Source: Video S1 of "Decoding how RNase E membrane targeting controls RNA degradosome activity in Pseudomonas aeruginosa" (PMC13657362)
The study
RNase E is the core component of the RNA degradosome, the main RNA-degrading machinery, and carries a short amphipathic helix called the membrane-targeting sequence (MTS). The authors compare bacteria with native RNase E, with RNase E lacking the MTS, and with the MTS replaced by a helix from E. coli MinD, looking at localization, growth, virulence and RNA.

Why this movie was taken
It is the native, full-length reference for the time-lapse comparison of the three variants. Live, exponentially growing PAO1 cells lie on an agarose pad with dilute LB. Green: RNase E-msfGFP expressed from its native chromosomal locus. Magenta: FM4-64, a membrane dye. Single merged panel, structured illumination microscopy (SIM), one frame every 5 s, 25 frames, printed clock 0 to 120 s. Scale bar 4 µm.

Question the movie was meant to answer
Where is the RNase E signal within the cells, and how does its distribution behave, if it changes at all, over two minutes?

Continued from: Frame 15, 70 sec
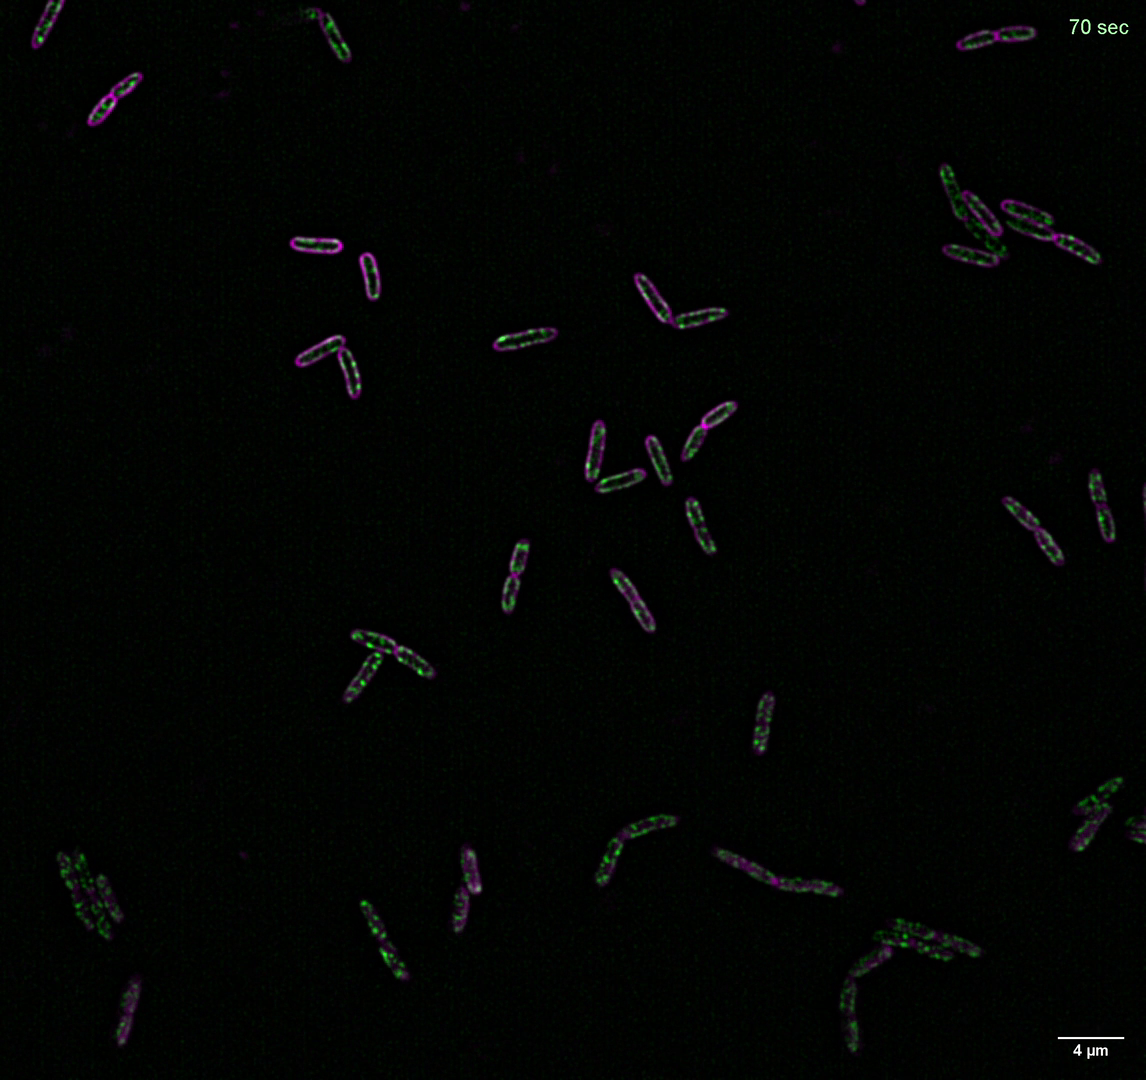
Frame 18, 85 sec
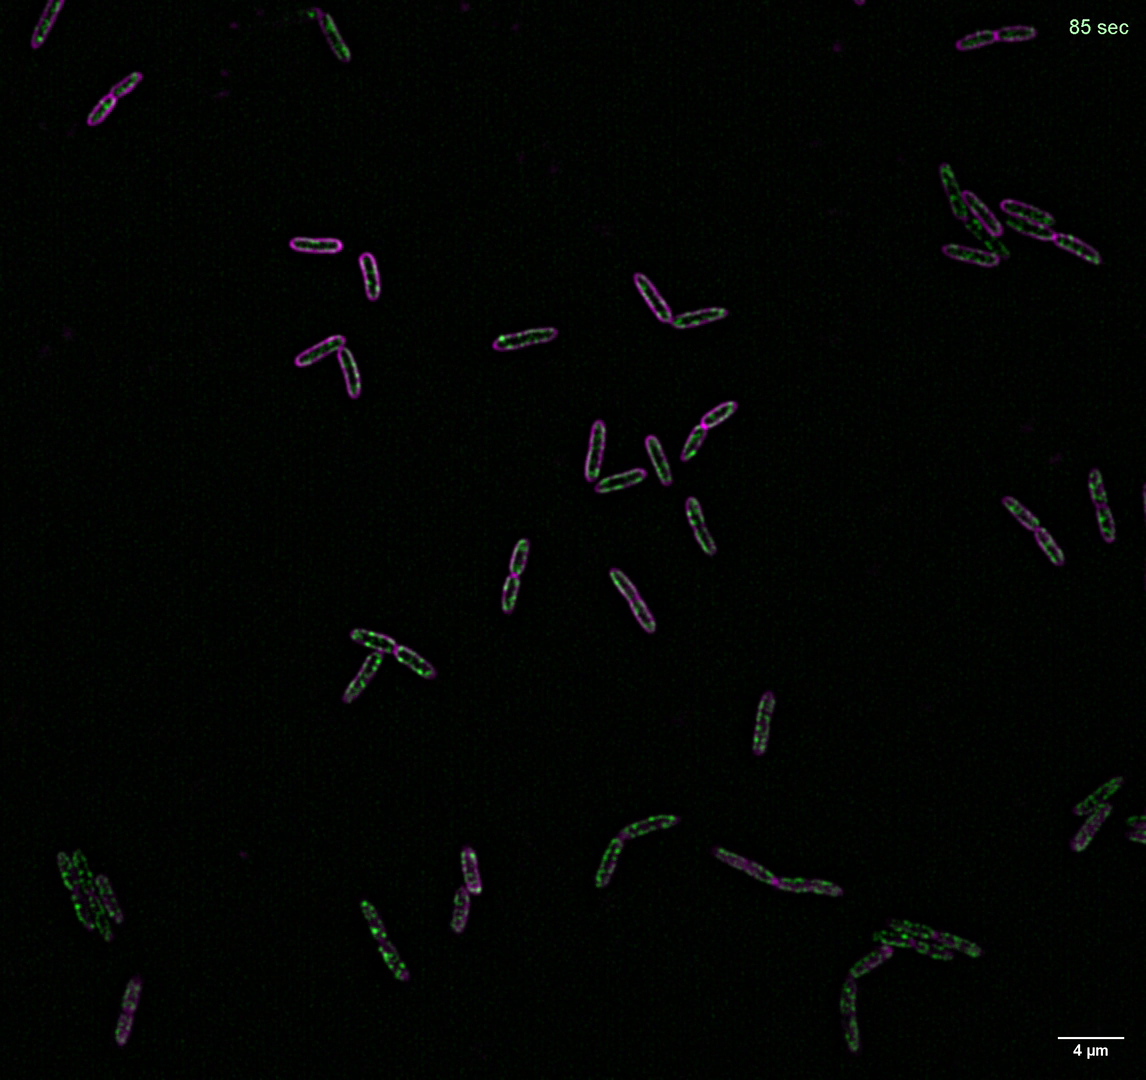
RNase E keeps regrouping at the membrane, and neighbouring sites in one cell behave differently. In the lower-left rod, the RNase E-msfGFP focus near the upper tip brightens a little at 75-80 s and weakens again by 85 s without moving. Meanwhile a focus just above mid-cell grows steadily from 70 to 85 s, and one just below stays strong. The tip changes are small enough to reflect focus, whereas the growth above mid-cell, against a steady total for the cell, is more likely local gathering of RNase E, perhaps around RNA.

The spot at the junction in the small touching pair remains throughout. It overlaps strong FM4-64 signal, so closely apposed membranes at the cell ends may contribute to its stability, rather than RNase E retention alone.

In the bent pair, foci scattered across the lower cell's width at 70 s give way to two peripheral rows by 85 s. A return toward mid-section explains this better than fresh recruitment from the cytoplasm, and supports persistent anchoring.

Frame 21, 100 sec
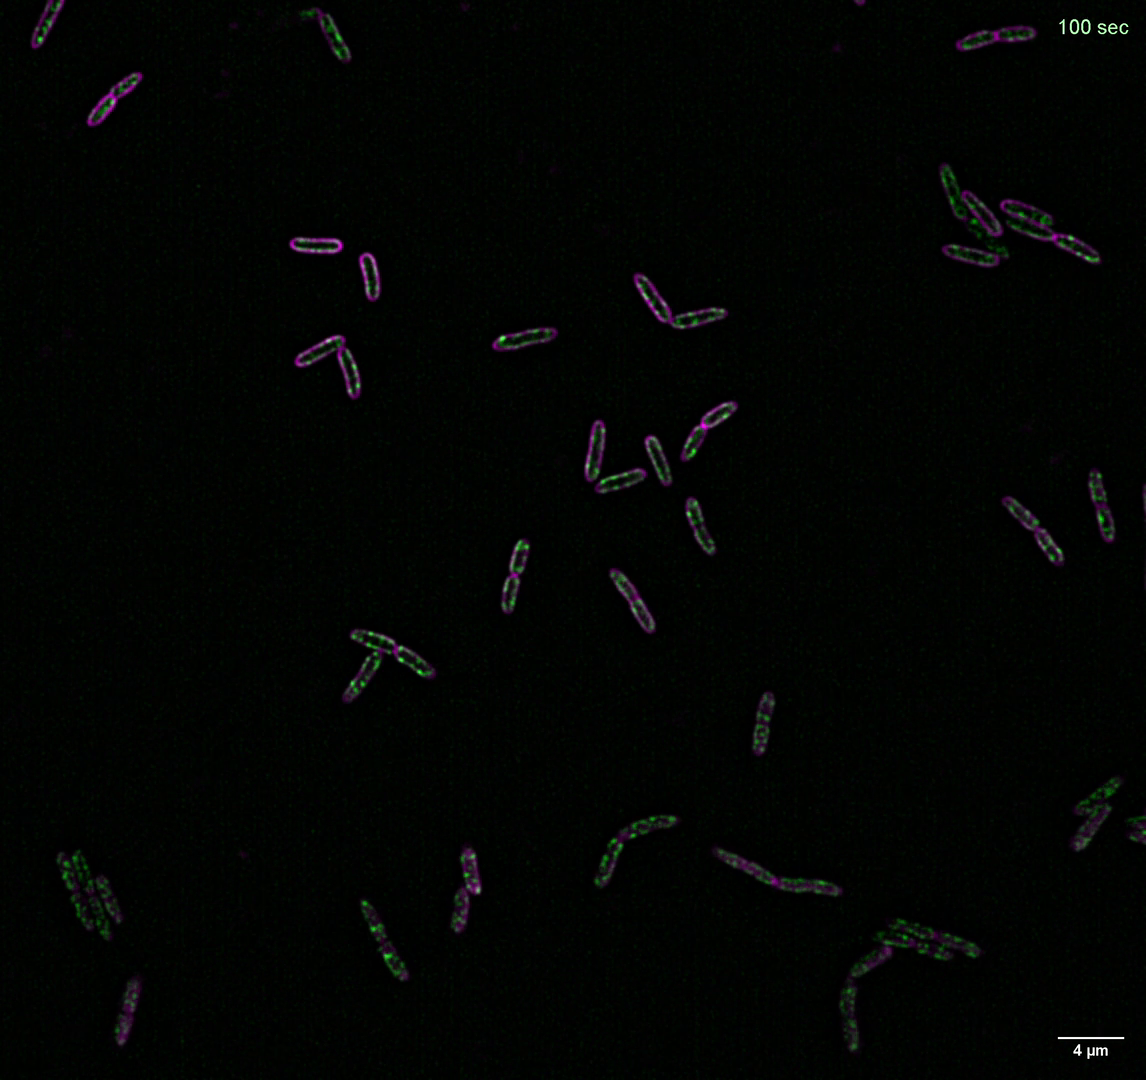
RNase E keeps regrouping along the membrane around clusters that stay put, and it still does not build up where cells divide. In the lower-left rod, the two RNase E-msfGFP foci flanking mid-cell persist: the lower one peaks at 90 s and is about as strong at 100 s as at 85 s, while the upper one and the tip focus weaken. No new polar accumulation appears. The junction spot in the small touching pair fades at 90-95 s and recovers by 100 s, so a lasting site need not hold a constant amount of RNase E.

The junctions of the constricted pair and the long chain stay rich in FM4-64 but poor in RNase E, although foci nearby change. RNase E therefore does not simply follow the amount of stained membrane. Septal RNA may be scarce, or membrane curvature and division proteins may disfavour clusters; FM4-64 also labels the outer membrane, so the contrast does not prove active exclusion.

The isolated rod shows more foci across its width at 100 s as its outline softens, which probably reflects a focus shift. Cells still in mid-section retain peripheral RNase E, so anchoring persists.

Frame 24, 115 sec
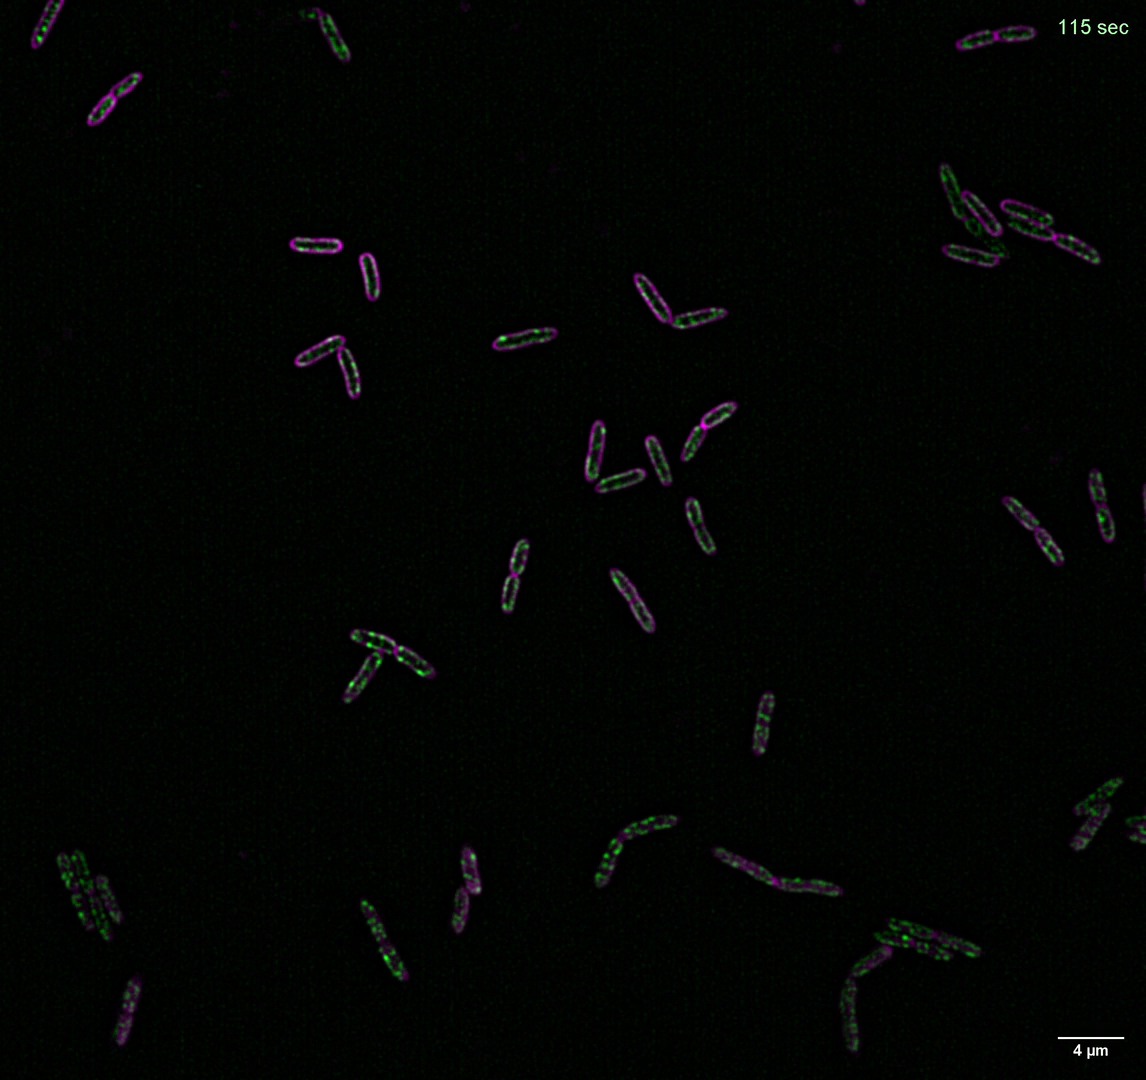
RNase E ends the two minutes much as it began: held at the membrane, but regrouping locally every few seconds. In the constricted pair, an RNase E-msfGFP focus stands out in the upper daughter at 105 s and has merged into a more even pattern by 115 s, while the septum stays poor in RNase E. In the three-cell group, the lower cell instead gains brighter foci by 110-115 s. Such opposite changes in one field fit local exchange, probably lateral diffusion plus brief trapping on RNA or partner proteins, rather than a cell-wide signal or bleaching.

The bent pair shows two peripheral rows at 105 s but spots across the lower cell's width at 115 s, probably because the focal plane again grazes the membrane. Cells in clear mid-section keep dim interiors, so turnover of clusters does not require visible release from the membrane. Whether the MTS provides that anchoring needs the variant strains.

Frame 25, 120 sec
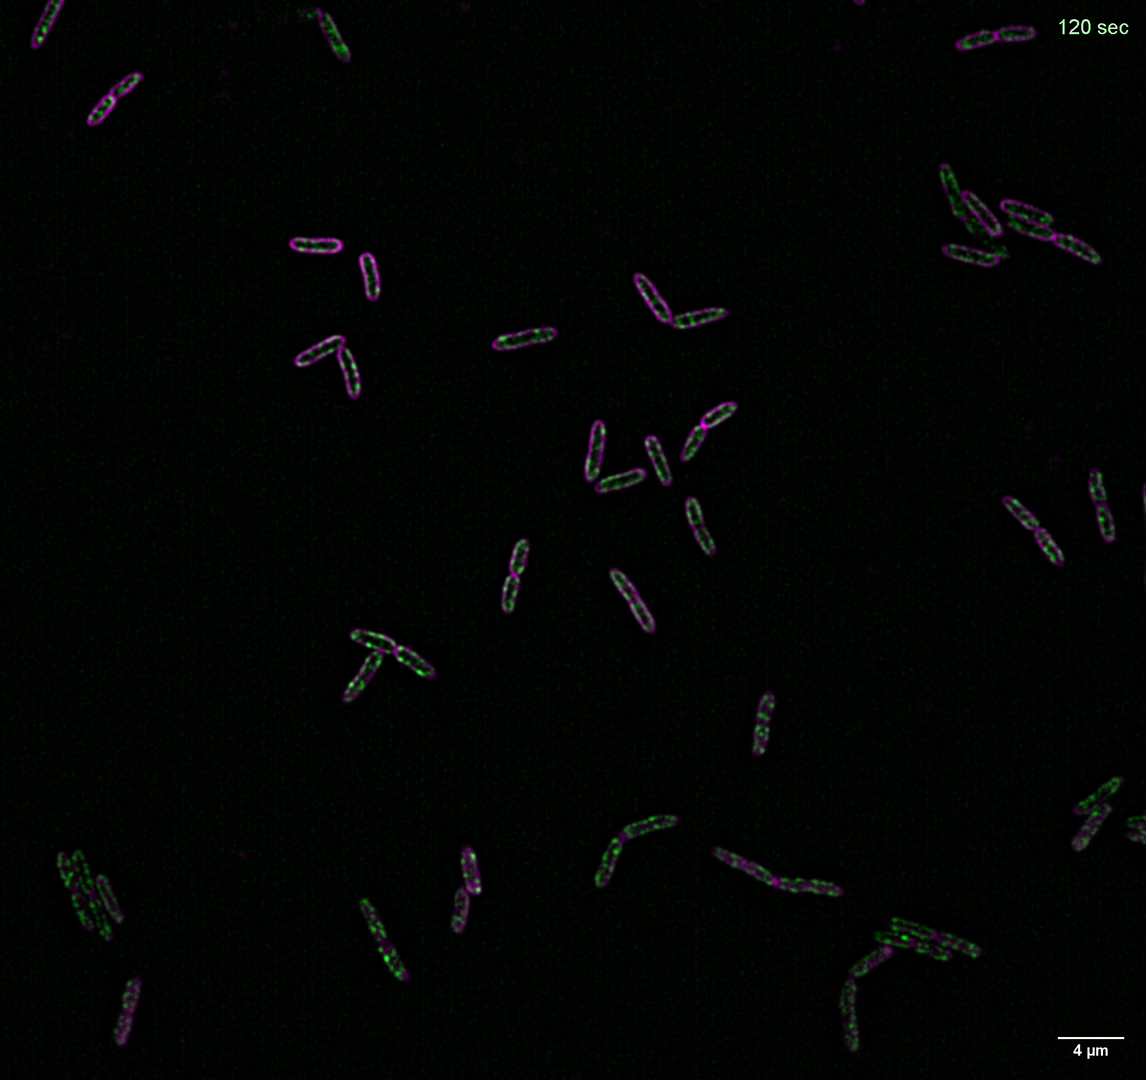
RNase E finishes the two minutes still anchored at the membrane, with local regrouping and no net relocation. In the three-cell group, the lower cell keeps bright RNase E-msfGFP foci on its side and near the junction through these last 5 s. In the right-hand cell, the focus near the outer tip is also unchanged, at the place it held at 0 s, while weaker foci along the sides shift. Some membrane sites thus hold RNase E for the whole two minutes; the frames cannot show whether the same molecules stay or are steadily replaced.

The lower cell of the bent pair again shows foci mainly along both edges after its spotted look at 115 s, supporting a brief focus shift rather than release. The constricted pair's septum stays poor in RNase E.

The fast changes probably redistribute existing molecules, since synthesis and msfGFP maturation take minutes. The native reference is therefore stable in location but only partly dynamic in arrangement, with quickly changing clusters among lasting ones. What holds the lasting ones, RNA or partners, remains untested here.

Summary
RNase E, the scaffold of the RNA degradosome, is held along the inner face of the cell envelope, where it forms clusters that probably contain RNA and partner proteins. At 0 s, RNase E-msfGFP foci and weaker linking signal line the long sides of rods in mid-section, at or just within the FM4-64 outline, and interiors are dim. By 10 s many weaker foci have rearranged although the cells have barely moved. Lifetimes are very unequal: a focus in the upper daughter of the constricted pair stands out at 105 s and is gone by 115 s, while one near the outer tip of a cell in the three-cell group holds its place from 0 to 120 s. Of the 100 brightest foci at 0 s, about a fifth are found at the same site in nearly every frame and about a fifth in no more than a third of frames. At 120 s RNase E is still peripheral and about 16% dimmer, probably from bleaching and focus drift. Lateral diffusion with trapping on RNA or partners would explain this, but neither was observed.

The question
RNase E sits at the cell periphery, in discontinuous foci along the length of the rods, and keeps that location while many foci rearrange over seconds to tens of seconds. No lasting polar relocation, pole-to-pole sweep or broad release into the cytoplasm appears; the share in each half of isolated cells stays nearly constant. The movie answers location clearly. It answers dynamics partly: among the brightest foci, 88% still have a focus at the same site after 5 s and about half after 60 s, against 20-30% expected by chance. Without the MTS, nearly all bright foci stay in place for 60 s in the companion movie, so imaging noise alone does not explain the native turnover. Abrupt focus shifts, near 15, 40, 70, 100 and 115 s, blur individual tracks, and molecular exchange is not visible. In PAO1, truncated RNase E lacking the MTS fails to localize near the membrane, and rifampicin disperses native foci (PMC11964227).

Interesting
1. Division sites rich in FM4-64 stay poor in RNase E. In six dividing cells or pairs, septal RNase E is 0.2-0.5 of the level along the sides, while FM4-64 is 1.3-2.3 times. Curvature, division proteins or scarce RNA could disfavour clusters there. I am fairly confident in the pattern, but not in the cause, because FM4-64 also labels outer membrane and the cell narrows there. Compare RNase E with an inner-membrane protein control and a division marker.

2. Some membrane sites keep a bright focus for two minutes while neighbours change within 5 s. Lasting sites may hold more RNA, or keep recruiting RNase E as molecules leave. Confidence is high that lifetimes differ, low on why. Bleaching single foci and watching recovery would separate retention from replacement; a time course after rifampicin would show whether lasting sites lose their foci later than brief ones.

3. End caps are on average slightly poorer in RNase E than the sides (about 0.9 of the side level, against 1.2 for FM4-64, in 13 rods), apart from occasional tip foci, but cells vary widely. Clusters may favour membrane near the nucleoid or avoid curved caps. Confidence is low, since focus and stain affect the comparison. Average three-dimensional profiles over many cells with DNA staining, and repeat in cells with altered shape or nucleoid position.

